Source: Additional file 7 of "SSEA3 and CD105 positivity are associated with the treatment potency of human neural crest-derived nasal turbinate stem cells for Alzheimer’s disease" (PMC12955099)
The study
The authors test nasal turbinate stem cells (NTSCs) from different donors, and SSEA3+/CD105+ cells sorted from them, in Alzheimer's model mice and in cerebral organoids grown from patients' induced pluripotent stem cells (iPSCs).

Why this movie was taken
It is one of six raw time-lapse recordings comparing a non-Alzheimer control organoid and an Alzheimer organoid, each mock-treated or cocultured with one of two NTSC preparations. This one is AD-CO#1, from a 76-year-old female patient (APOE3/E4), cocultured for 5–6 days with NTSCs-SC (sorted SSEA3+/CD105+ cells expanded to passage 5). The stem cells were in the upper chamber of a Transwell, the organoids in the lower. Organoids were about 40 days old, loaded with the calcium dye Fluo-4 AM (green, brighter when calcium rises) and imaged live on a confocal microscope at 37 °C. Single panel, 60 frames; frame interval and scale are not given.

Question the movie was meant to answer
Does the Fluo-4 signal in this cocultured organoid change spontaneously over time, and if so where, how often and how strongly?

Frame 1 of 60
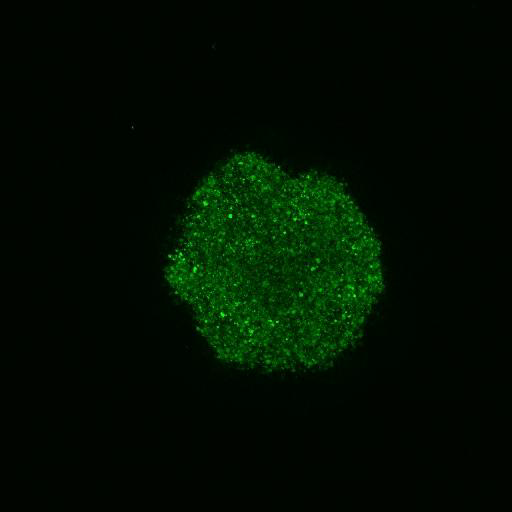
This organoid is a ball of patient-derived neural tissue, at about 40 days probably a mixture of dividing progenitors and young neurons. Its cells took up Fluo-4 AM, and their esterases trapped the dye inside, so brightness reports free cytosolic calcium, along with how much dye each cell holds. Resting cells pump calcium out and into the ER. In neurons, firing opens voltage-gated channels and calcium jumps, then clears over seconds; progenitors and glia tend to produce slower rises through ER release. In other Alzheimer's models, amyloid and altered ER stores disturb this balance, in the direction of either hyperactivity or silence. The sorted stem cells sat across a Transwell membrane, so they could act on this tissue only through what they secreted, and the movie asks what spontaneous activity it shows after that exposure.

At the start, the lobed tissue holds a low, fairly even signal, with scattered cell-sized bright spots, several near the margin and a few deeper in. Those cells may be caught in a calcium rise, or may be dye-rich or dying cells with lasting high calcium; one frame cannot separate these. The dimmer centre probably reflects poorer dye and light penetration, or the curve of the tissue, rather than quieter cells.

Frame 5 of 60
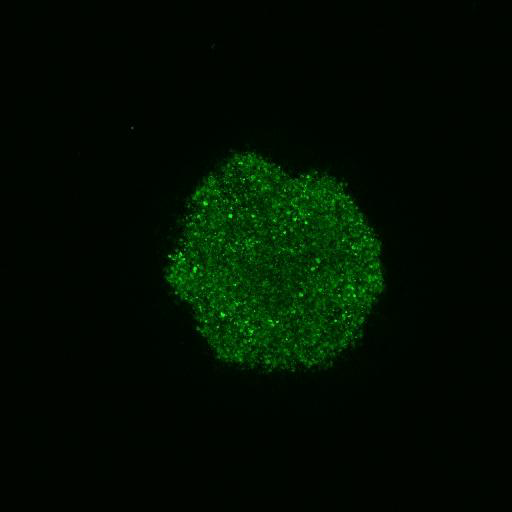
The organoid stays at its calcium baseline over these five frames: no cell clearly rises or falls, and no wave or tissue-wide flash crosses it. Cells here are probably balancing calcium leak against pumping, with no shared burst of firing, which would brighten many neurons together.

The brightest cells, including the isolated one in the upper lobe, the cluster in the side bulge and the pair near the centre, all keep their place and roughly their brightness. That weakens the idea that the first frame caught them in brief, spike-driven transients, and favours heavy dye loading, dye held in compartments, or lasting high calcium in stressed or dying cells. A slow rise in a progenitor or glial cell could still look this steady, since the frame interval is unknown. The fine speckle changes only as much as noise and compression would make it, so small single-cell events could be hidden. Such a short quiet stretch cannot yet show that the tissue is silent.

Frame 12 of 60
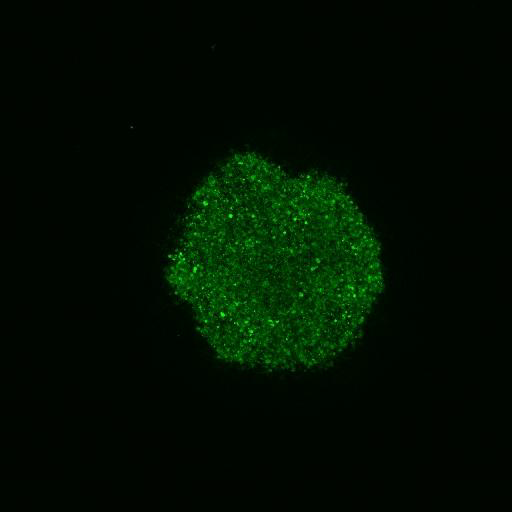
Two single cells have begun slow calcium rises while the rest of the organoid stays near baseline. One, in the shoulder of tissue across the notch from the upper lobe, climbs steadily from about frame 6 and is roughly 17% brighter by frame 12. The other, inside the upper lobe, starts a frame or two later and gains about 14%. The tissue around each stays level, so a focus shift or a change in illumination is unlikely, and calcium is probably rising within these cells. A climb over several frames fits ER release or sustained entry in a progenitor or glial cell, although summed firing in a young neuron could look the same because the frame interval is unknown.

No wave spreads from either cell, and the tissue does not flash. The brightest cells, in the upper lobe, the side bulge, near the centre and along the lower margin, keep their places and nearly their brightness, so lasting differences in dye load or resting calcium still explain them best. The tissue as a whole neither brightens nor fades appreciably, which argues against broad calcium overload or strong dye loss so far.

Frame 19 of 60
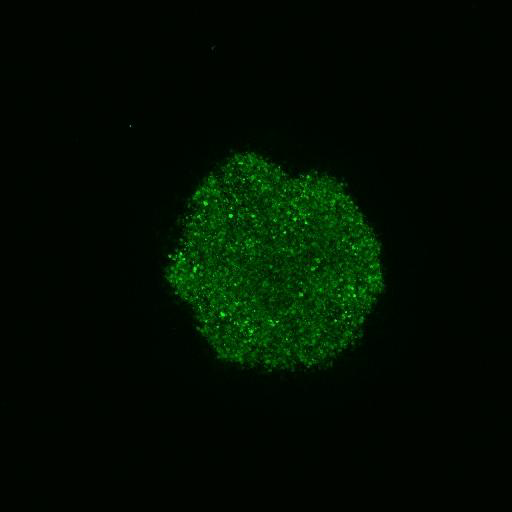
The shoulder cell completes a calcium transient: it peaks around frames 14–16, about 20% above its start, and is nearly back to baseline by frame 19. A rise that falls again shows that this cell can clear its calcium, presumably by pumping it out and back into the ER, and it cannot be explained by fixed dye load. The upper-lobe cell that began to rise earlier reaches about 20% above its start and stays raised. At the margin opposite the side bulge, another cell loses about 17% of its signal between frames 12 and 17 and then stays low, possibly the end of an elevation that was already under way when recording began.

These cells lie far apart and change at different times, so each is probably acting alone. That fits the tissue's age: cerebral organoids imaged at days 76–104 showed individual transients with little synchrony [PMC6739638], and this one is younger still. The bright cells in the upper lobe, side bulge, centre and lower margin persist. Their steadiness does not prove normal resting calcium, because a single-wavelength dye cannot distinguish a stable high level from heavy loading.

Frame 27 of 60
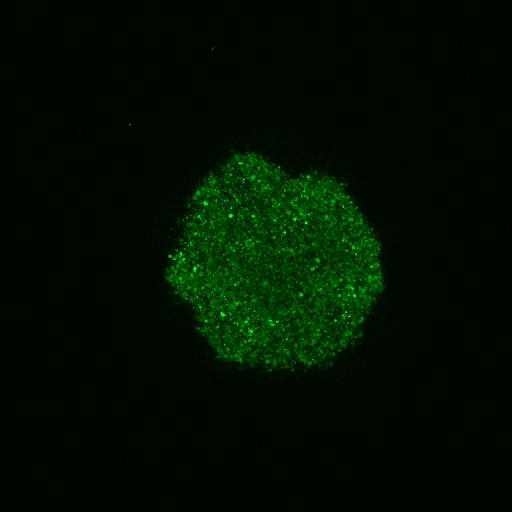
The shoulder cell fires a second calcium transient, and a different cell begins its first. The shoulder cell rises again from about frame 23 to a peak near frame 26, about 20% above baseline like the first time but with a faster climb, some 11 frames after its first peak. A repeat of similar size would fit a store that refills and releases again through IP3 receptors, or separate bursts of firing in a young neuron; two events are too few to call it a rhythm. Just inward of the side bulge, another cell brightens by about 20% between frames 19 and 23 and then starts a slow decline. The upper-lobe cell stays raised, with perhaps a slight fall by frame 27.

The three cells are not in step, no neighbours brighten in sequence, and the tissue does not flash as a whole. The bright cells in the upper lobe, side bulge, centre and lower margin are still there. Trapped Fluo-4 escapes once a membrane ruptures, so cells that keep their signal probably still have intact membranes, though stressed cells, or dead ones that had already settled into a stable state, remain possible.

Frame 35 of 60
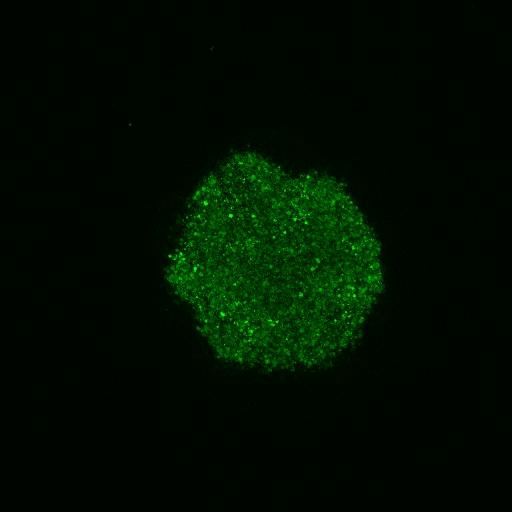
A cell on the flank of the upper lobe facing the side bulge undergoes one of the larger calcium rises so far. It begins at about frame 27, brightens by roughly 35% over the next five or six frames and stays high through frame 35. A second cell a few cell widths away starts about four frames later and gains nearly 20%. The delay could mean that a signal passed between them, but the tissue in between does not brighten, so two independent events are just as likely. Meanwhile the shoulder cell returns to baseline after its second transient, and the cell inward of the side bulge has nearly recovered.

Radial glia can pass calcium waves through gap junctions and released ATP, without mature synapses. In zebrafish cerebellar radial glia, blocking gap junctions stopped spreading waves but left basal local events [PMC8706707], so the local activity here does not need a coupled network. Brief waves could still fall between frames. The tissue as a whole neither brightens nor dims clearly. Whether the stem-cell secretions altered this activity needs the mock-treated organoid for comparison.

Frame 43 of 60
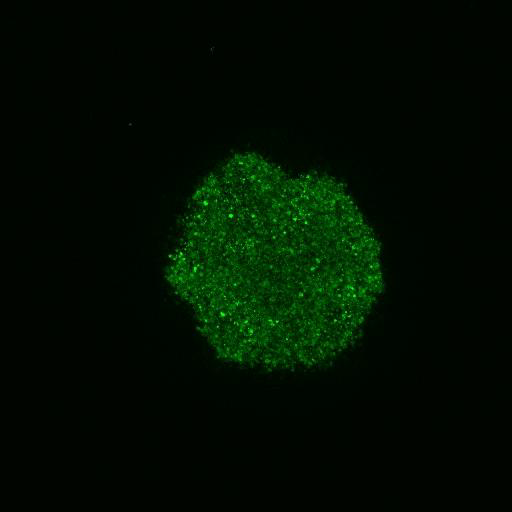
The two flank cells are clearing their calcium. The larger rise has lost more than half its height by frame 43, and the smaller one is close to baseline. The larger transient falls more slowly than it rose, as expected when channels let calcium in quickly and pumps remove it gradually. In the shoulder, a cell next to the one that made two transients has been brightening slowly since about frame 31 and is roughly 15% up. It may be an independent store-operated entry, or a response to something its neighbour released; the quiet of the first cell during this climb gives no support for direct coupling.

No wave crosses the tissue and it does not flash. The bright cells in the upper lobe, side bulge, centre and lower margin persist, including both cells of the central pair, which hold a steady level. The tissue keeps its outline and its cells hold their positions, so movement or swelling is unlikely to account for these local changes. Isolated action potentials in young neurons may admit too little calcium to show here.

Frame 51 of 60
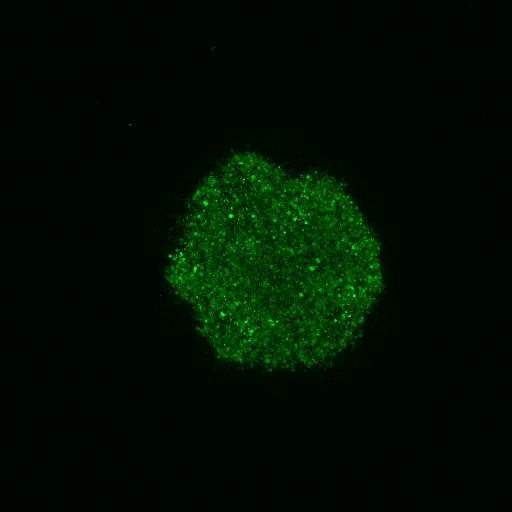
One cell near the organoid's centre, the lower of an adjacent pair, undergoes a calcium rise. It has been visible and steady since the start, then brightens by about 30% between frames 46 and 50 and is still near its peak at frame 51. Its partner changes by only a few percent, so the two cells are not rising together, and nothing here shows them to be coupled. The steadiness of the partner and of the surrounding tissue also makes a local focus shift an unlikely cause.

A rise over a few frames after long quiet could be ER release followed by store-operated entry in a progenitor or glial cell, or a burst of firing in a young neuron; failing clearance in a stressed cell would also raise calcium, and the decay, if one comes, would help separate these. Elsewhere, the larger flank transient is close to baseline by frame 48, having lasted some 20 frames, and the slow climb in the shoulder continues. The isolated bright cell in the upper lobe and the one near the lower margin barely change, and no wave or shared flash appears.

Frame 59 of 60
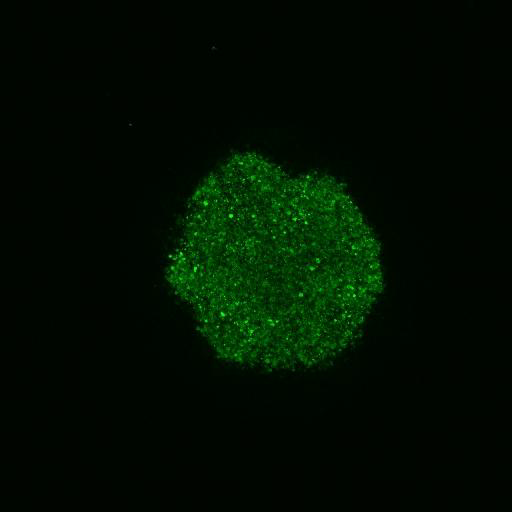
The lower central cell starts to clear its calcium while a new rise begins in the side bulge. The central cell peaks around frames 50–51 and then falls gradually, losing about a third of its rise by frame 59, so its pumps now outpace entry and release. That favours a slow, recoverable signal over lasting overload, though the recovery is incomplete. In the side bulge, a cell near the outer edge, separate from the persistently bright cluster, was steady until about frame 51 and then brightens by nearly 40%, with no decay yet. The slow climb in the shoulder cell has also reached roughly 35% above its level in the first half.

These three cells lie in different regions and are at different phases: falling, rising quickly and rising slowly. Each therefore appears to handle calcium on its own schedule. No wave spreads from any of them and the tissue does not flash, so activity is sparse and local rather than absent. Whether the stem-cell secretions affected it can be judged only against the mock-treated organoid.

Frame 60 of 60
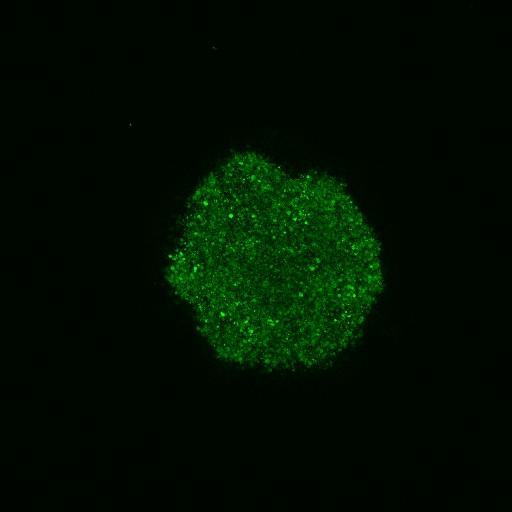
The organoid ends the recording with a few single cells still at raised calcium and the rest of the tissue near baseline. The side-bulge cell and the slowly climbing shoulder cell remain high, and the lower central cell is only partly recovered, so the full duration of these events is cut off. The persistently bright cells in the upper lobe, side bulge and lower margin are unchanged in this last frame.

For the movie's question, spontaneous activity is present but sparse. Single cells in the upper lobe, its flank, the shoulder, the side bulge and the centre brighten by about 15–40%, at different times and for roughly 8 to 30 frames where the decay can be followed. Only the shoulder cell clearly repeats, and no wave or synchronous burst appears. Faster or weaker firing in young neurons could still have escaped this sampling. The tissue kept most of its dye and its cells kept their positions, which argues against widespread membrane failure, but sparse slow calcium events alone show neither rescue nor harm by the stem-cell secretions.

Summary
This organoid is young neural tissue, probably progenitors and immature neurons, whose cells trap Fluo-4 and report free calcium. Its cells presumably hold calcium low by pumping it out and into the ER; neuronal firing or ER release would raise it. From frame 1 to frame 60 the tissue as a whole stayed within about 1.5% of a steady level, without a shared flash or a travelling wave. The brightest cells in the upper lobe, side bulge and lower margin stayed bright throughout, which favours heavy dye loading or lasting high calcium over brief firing.

Against that background, single cells made slow, separate calcium rises. A shoulder cell across the notch from the upper lobe peaked twice, near frames 15 and 26. An upper-lobe cell rose from about frame 7 and had returned by about 42; a cell inward of the side bulge rose at 19–23; two cells on the upper-lobe flank rose from about 27 and 31 and recovered. The lower cell of the central pair rose at 46–50 and partly recovered, and a side-bulge cell rose from 52 and was still high at the end. Three other cells changed more slowly or in one direction: a steady climb beside the shoulder cell, a fall at the margin opposite the bulge, and a gradual fade below the centre.

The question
Yes, the signal changes spontaneously, sparsely and cell by cell. Where: in scattered cells of the upper lobe and its flank, the shoulder, the side bulge and the centre. How often: about eight discrete rises in seven cells over 60 frames, among roughly 250 resolvable bright spots; only the shoulder cell clearly repeats, with peaks about 11 frames apart. How strongly: about 15–40% above each cell's own baseline. Completed events last roughly 8 to 30 frames, but without a frame interval no rate per minute can be given, and events shorter than the sampling or within the noise could be missed. In the companion recording of the mock-treated Alzheimer organoid, changes of this kind are about as numerous; they are roughly twice as numerous in each of the three non-Alzheimer organoids. With one organoid per condition and unmatched loading and noise, this shows neither an effect of the stem-cell secretions nor its absence.

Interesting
1. Two cells on the upper-lobe flank, a few cell widths apart, rise about four frames apart, and a shoulder cell begins to climb as its neighbour falls quiet. A local signal such as ATP could link such cells, or chance could. Confidence is high that the larger flank rise is real, moderate for the smaller one, and low that they are linked, because tissue between the flank cells stays level. Faster z-stacks, a gap-junction blocker and a purinergic blocker would test this.

2. The shoulder cell's two transients are similar in size, but the second climbs faster. An ER store that refills and releases again, or two bursts of firing, could explain this. Confidence is high that both occurred, low about the mechanism. Tetrodotoxin, store depletion with thapsigargin, and later staining of the same cell for SOX2 and neuronal markers would separate these.

3. The brightest cells are mostly not the ones that signal. They may be better loaded, a different cell type, or stressed with lasting high calcium. Confidence is high that they persist, low about why. A ratiometric or calcium-insensitive reference dye, a cell-death marker, and ionomycin as a dye control would test this.

